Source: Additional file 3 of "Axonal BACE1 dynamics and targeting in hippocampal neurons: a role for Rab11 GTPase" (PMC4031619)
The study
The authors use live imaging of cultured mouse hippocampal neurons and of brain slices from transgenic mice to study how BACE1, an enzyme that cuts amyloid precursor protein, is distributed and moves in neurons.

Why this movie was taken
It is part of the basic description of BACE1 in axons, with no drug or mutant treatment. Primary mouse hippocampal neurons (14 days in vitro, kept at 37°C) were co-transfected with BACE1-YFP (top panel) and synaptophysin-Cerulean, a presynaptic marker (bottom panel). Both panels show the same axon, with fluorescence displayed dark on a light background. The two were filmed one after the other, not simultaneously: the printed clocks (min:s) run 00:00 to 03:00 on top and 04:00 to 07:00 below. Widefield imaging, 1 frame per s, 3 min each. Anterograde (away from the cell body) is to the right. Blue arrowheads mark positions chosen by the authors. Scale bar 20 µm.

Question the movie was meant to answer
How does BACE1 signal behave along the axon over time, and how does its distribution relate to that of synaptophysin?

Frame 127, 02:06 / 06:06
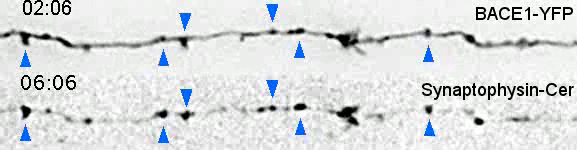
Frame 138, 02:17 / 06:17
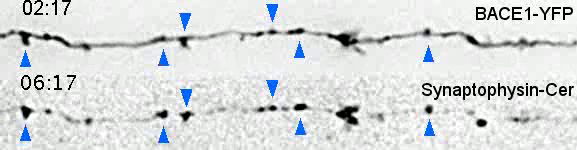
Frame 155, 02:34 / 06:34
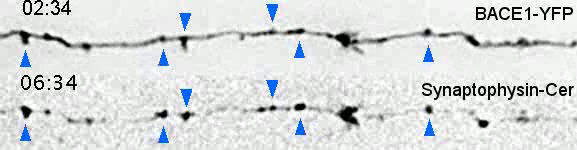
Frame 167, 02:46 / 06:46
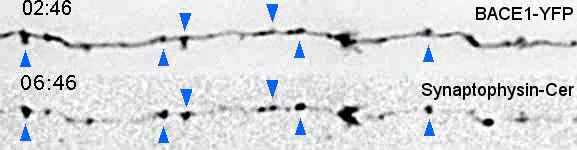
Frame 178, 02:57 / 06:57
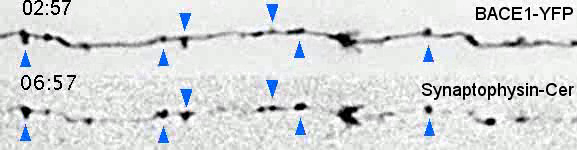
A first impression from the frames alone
A whole large synaptophysin cluster travels distally in two phases, with a leading tip and then a trailing tail. Seen: after about a minute as a tilted, nearly stationary body, the punctum rounds up between about 06:10 and 06:17, puts out a distal point near 06:24, pauses until about 06:34, then moves on until roughly 06:52. The total is about 2 µm. Weak signal trails on its proximal side to the end, while the last marked bouton and the far-distal cluster stay put. The notes place a faint packet arriving on its proximal side at about 06:08, just before the first shift. Inference: a large vesicle pool, perhaps an orphan cluster with no active zone, moves as a loosely cohesive unit. Its front extends before the rear follows, which a single rigid carrier would not do. The arrival could have triggered the release or may only coincide with it. Local movement of the axon is the main alternative.

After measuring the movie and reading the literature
A synaptic vesicle cluster creeps along an axon
In a resting cultured neuron, one large cluster labelled for a synaptic vesicle protein slid about 2 µm along its axon in two steps while seven neighbouring clusters stayed still; the authors' own figure plots this, and such mobile clusters were already known.

One large unmarked synaptophysin cluster at the axon's bend does move. Between about 06:10 and 06:52 it shifts 2.1 µm (1.85 µm by a second measure), while 7 of 7 large or marked neighbours shift 0.15 µm or less. It goes in two bouts, 0.78 and 1.33 µm, with about ten seconds of rest between. A strand about three times brighter than empty axon is left behind on the old path.

The claim that its tip leaves first failed. Timed separately in three shifts of this cluster, the front leads the rear by 0 s in the first bout, 0-2 s in the second and 0-1 s in an earlier backward shift, at 1 s sampling. The cluster does stretch: in the first bout its front goes about twice as far as its rear, then partly returns. A static bouton fluctuates in length by up to 3 px, so even the stretch is a modest effect.

The faint packet is real, the only clear one to cross that gap in three minutes, and it joins just before the first bout. But it is one arrival, and two of three shifts had none, so a trigger is untested and not favoured.

I favour a loosely held vesicle cluster moving inside a fixed axon (about 70%): the bend, a punctum on the slope and the last bouton stay put. A migrating varicosity (about 18%) cannot be excluded without a fill. 'Orphan, without an active zone' and any motor are inference; the markers that would decide are absent.

The cluster was already restless: it lost a distal tail in the first half minute and shifted backward near 04:50. In the BACE1 recording minutes earlier, a large BACE1 body stretches, travels about 8.7 µm to the last marked bouton and returns nearly to where the synaptophysin cluster is then seen. Whether they are the same object cannot be told from sequential filming.

The paper plots both in Figure 4D, which marks this punctum with an arrow, while the text uses the movie to argue that stationary BACE1 sits at presynaptic sites. My kymographs match the printed ones only when mirrored, though figure and movie legend both call rightward anterograde. 'Distal' is therefore unsettled.

Mobile, merging and shedding synaptophysin packets of all sizes are established in hippocampal axons (PMC2908741; also). The finding is real but ordinary: one more example, already plotted by its authors.

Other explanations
(1) The varicosity itself (swelling plus vesicles) migrates along a fixed axon, about 18%. For: in PMC3512030 synaptophysin-GFP changes closely tracked a cytosolic fill. Against: nothing decisive; no fill here. It would still be a mobile presynaptic element. (2) Local sliding or bending of the shaft, about 8%. For: the off-line dip in phase 1. Against: slope punctum, strand and last bouton stay put. (3) Focus, drift or display scaling, about 2%. Against: edge shifts are 1.8-2.2 µm at thresholds 120-190 and 7 of 7 references are fixed. Gain and saturation could still inflate area and brightness. (4) One rigid tubulovesicular carrier, about 2%. Against: 0.05-0.08 µm/s is far below the paper's mean BACE1 carrier speed of about 0.56 µm/s, and its length changes. The absence of a front-first order removes one of the first reader's arguments against this rival.

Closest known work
Nearest: PMC2908741 (opened, passages), vesicle superpool in hippocampal neurons. Same: synaptophysin packets large and small, moving both ways, merging and shedding; it cites Krueger 2003 for recently mobile orphan synapses. Different: the passages read do not describe one large cluster stretching and relaxing at 1 s sampling. PMC3512030 (opened, passages): synaptophysin-GFP puncta mostly stable, a subset repositioning; under cofilin(S3A) more translocation and splitting; GABAergic axons, 20 s or 1 min sampling. PMC7578807 (opened, passages): VAMP2 puncta of all sizes move intermittently, merge and split; single vesicles make ~1 µm actin-driven bouts. PMC3103415 (opened, passages): synaptophysin and Bassoon transport vesicles in young axons move in a saltatory fashion both ways and often together. Seen in search only: PMC7801664, PMC10593750 (liquid-like vesicle clusters). Left as new after these: nothing general; one detailed 1 s example.

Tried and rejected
Front-first timing: tested per event and rejected. My earlier 3 s lead: withdrawn. Stage drift: rejected, 7 of 7 references fixed. Threshold artefact: shifts agree at 120-190; at 80 the rear edge locks onto the tail. Duplicate frames: none. First axon trace spoilt by label masking, replaced by a minimum-cost path. First packet search captured by the slope punctum, redone on x 438-468. Arrival statistics: not possible with one arrival.

